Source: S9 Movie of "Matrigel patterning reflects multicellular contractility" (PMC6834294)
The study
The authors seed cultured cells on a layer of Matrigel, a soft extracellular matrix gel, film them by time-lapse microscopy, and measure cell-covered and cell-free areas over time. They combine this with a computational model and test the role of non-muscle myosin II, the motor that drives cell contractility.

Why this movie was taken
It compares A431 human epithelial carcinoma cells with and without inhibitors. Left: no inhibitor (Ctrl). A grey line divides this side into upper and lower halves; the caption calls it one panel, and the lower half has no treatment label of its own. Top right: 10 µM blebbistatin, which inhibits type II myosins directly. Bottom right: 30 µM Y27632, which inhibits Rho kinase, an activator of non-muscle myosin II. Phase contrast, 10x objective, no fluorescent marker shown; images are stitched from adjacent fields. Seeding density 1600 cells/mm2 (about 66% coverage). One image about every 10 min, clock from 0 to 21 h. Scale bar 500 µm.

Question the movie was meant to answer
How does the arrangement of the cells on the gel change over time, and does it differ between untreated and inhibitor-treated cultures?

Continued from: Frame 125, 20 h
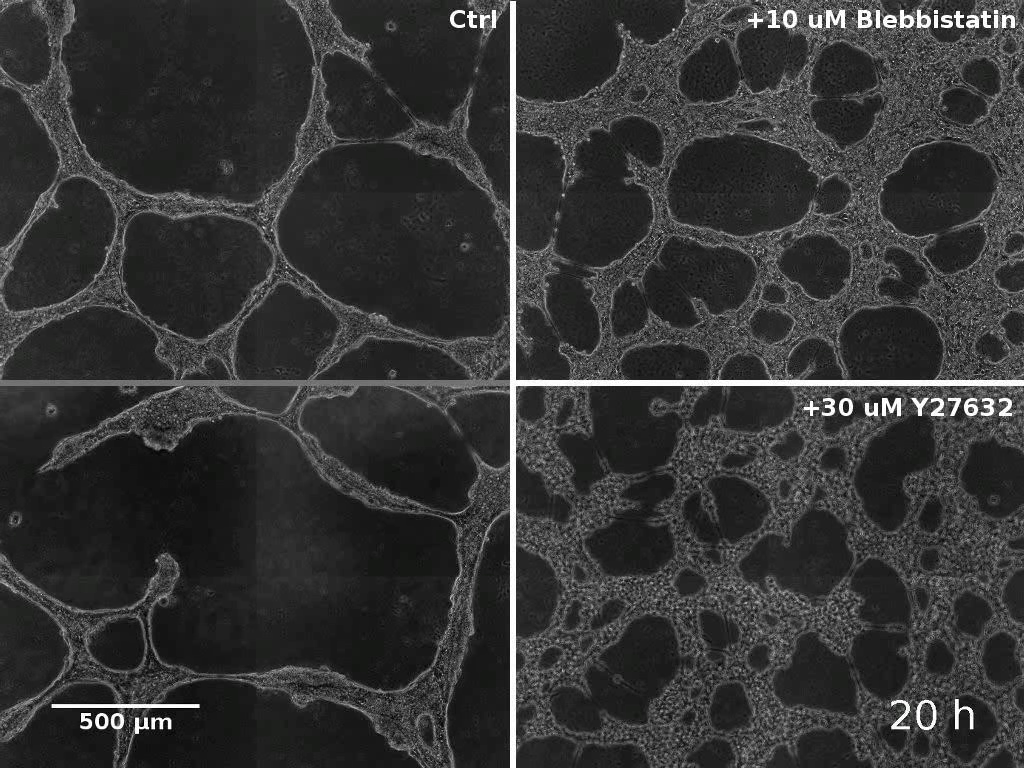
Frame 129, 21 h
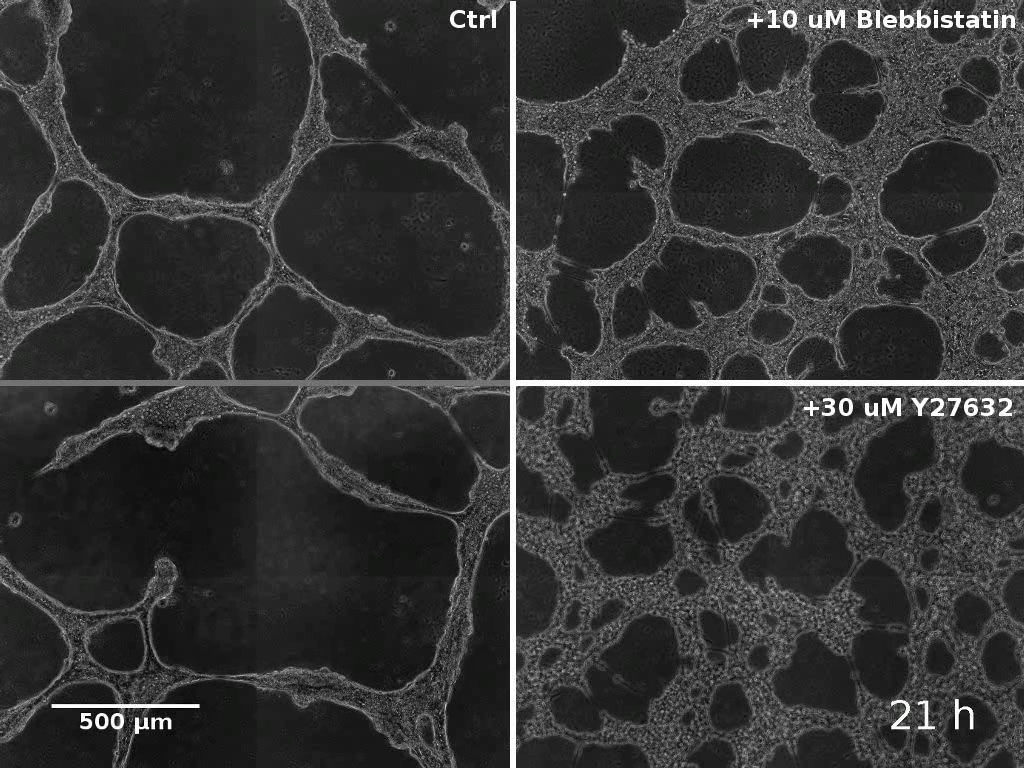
The untreated network is still failing at thin links and redistributing its tension, even at the end of the movie. In the upper control, the fine strand rising from the cord at the far edge holds at first, then disappears between images about 10 min apart. The cell mass it was attached to becomes a rounded knob. Around the break the rest of the network lurches: cords on the far side from it move by about 15 to 25 µm, partly return, and end displaced away from the broken strand, while cords near it move less. The uneven shift means that the layer itself deforms. Background spots stay put, but they may lie on the dish, so the gel could be carried along with the cells. In the lower control, the blunt hook and long cords barely change, consistent with tension balanced by adhesion for now.

With blebbistatin, the strand between two stacked gaps parts, but its remnant stays as a prong. Y27632-treated cells largely keep their pattern. At 21 h, untreated cells cover only about a quarter of the field as narrow cords, against about half with blebbistatin and nearly 60% with Y27632. This supports contractility as a driver of opening, though the denser starts still limit comparison.

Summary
A431 cells adhere to one another and to the soft gel, so cell tension can pull the layer together while spreading and anchorage resist. At 0 h the cells form a scattered or patchy layer. By 2 h the untreated cells had gathered into a network, and by 7 h wide gaps were enclosed by cords, with close to 60% of the field bare. Later change was slower: strands thinned for hours, then failed and recoiled within tens of minutes, and neighbouring gaps merged. Some new contacts also formed, so cells were not only retracting. By 21 h few, narrow cords covered about a quarter of the field, and links were still breaking.

With either inhibitor the cells kept broad, perforated sheets, with about 30% bare at 7 h. After that the two diverged. The Y27632 sheet slowed, reaching about 41% bare at 21 h, whereas the blebbistatin sheet opened as fast as the controls, to about 49%. This fits actomyosin tension, carried through cell junctions, driving gap opening against adhesion. In other epithelial cells on Matrigel, phosphorylated myosin light chain lines the sheet edge, and both inhibitors block deformation of the gel (PMC4571640). Tension, myosin activity and gel deformation were not measured here, so the mechanism remains an inference.

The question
The movie clearly shows that untreated cells withdraw into a coarsening network, whereas inhibited cells keep a more continuous sheet with smaller gaps. Most of the difference arises by 7 h and it lasts to 21 h. It answers only partly whether myosin II inhibition causes it. At 0 h about 9% of the blebbistatin field is bare and 21% of the Y27632 field, against 28% and 38% in the upper and lower controls, and each drug has one field. Density matters: in another movie of this study, untreated A431 cells seeded at 2680 cells/mm2 keep a monolayer for 20 h. Against density as the whole explanation, Y27632 began only slightly denser than the upper control yet opened far less. Matched starting coverage, replicates and measured areas would settle this.

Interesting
The blebbistatin sheet keeps opening while the Y27632 sheet nearly stops: from 7 to 21 h bare gel rises by about 22 and 9 points of the field, against 16 to 19 in the controls. Inhibition at 10 µM may be partial or may fade; this dose lies near the drug's solubility limit, and it is light-sensitive (PMC4886532). Rho kinase also has other targets. The divergence is clear, its cause uncertain; redosing, phosphorylated myosin staining and myosin II knockdown would test it.

Straight, paired lines cross several Y27632 gaps, some lasting from 7 to 21 h. They could be stretched cells, matrix drawn into fibres or gel folds. The persistence is clear but the identity is uncertain; labelled laminin with membrane and actin markers would distinguish them.

The free-ended cord in the lower control shortens slowly, drops by about 40 µm within 20 min near 8 h as its thin tip lets go, then keeps creeping inward and thickens. Cells may release a holding adhesion and pile up. Shortening is certain, the mechanism moderately likely; traction microscopy, labelled adhesions and confocal counts of nuclei would test it.

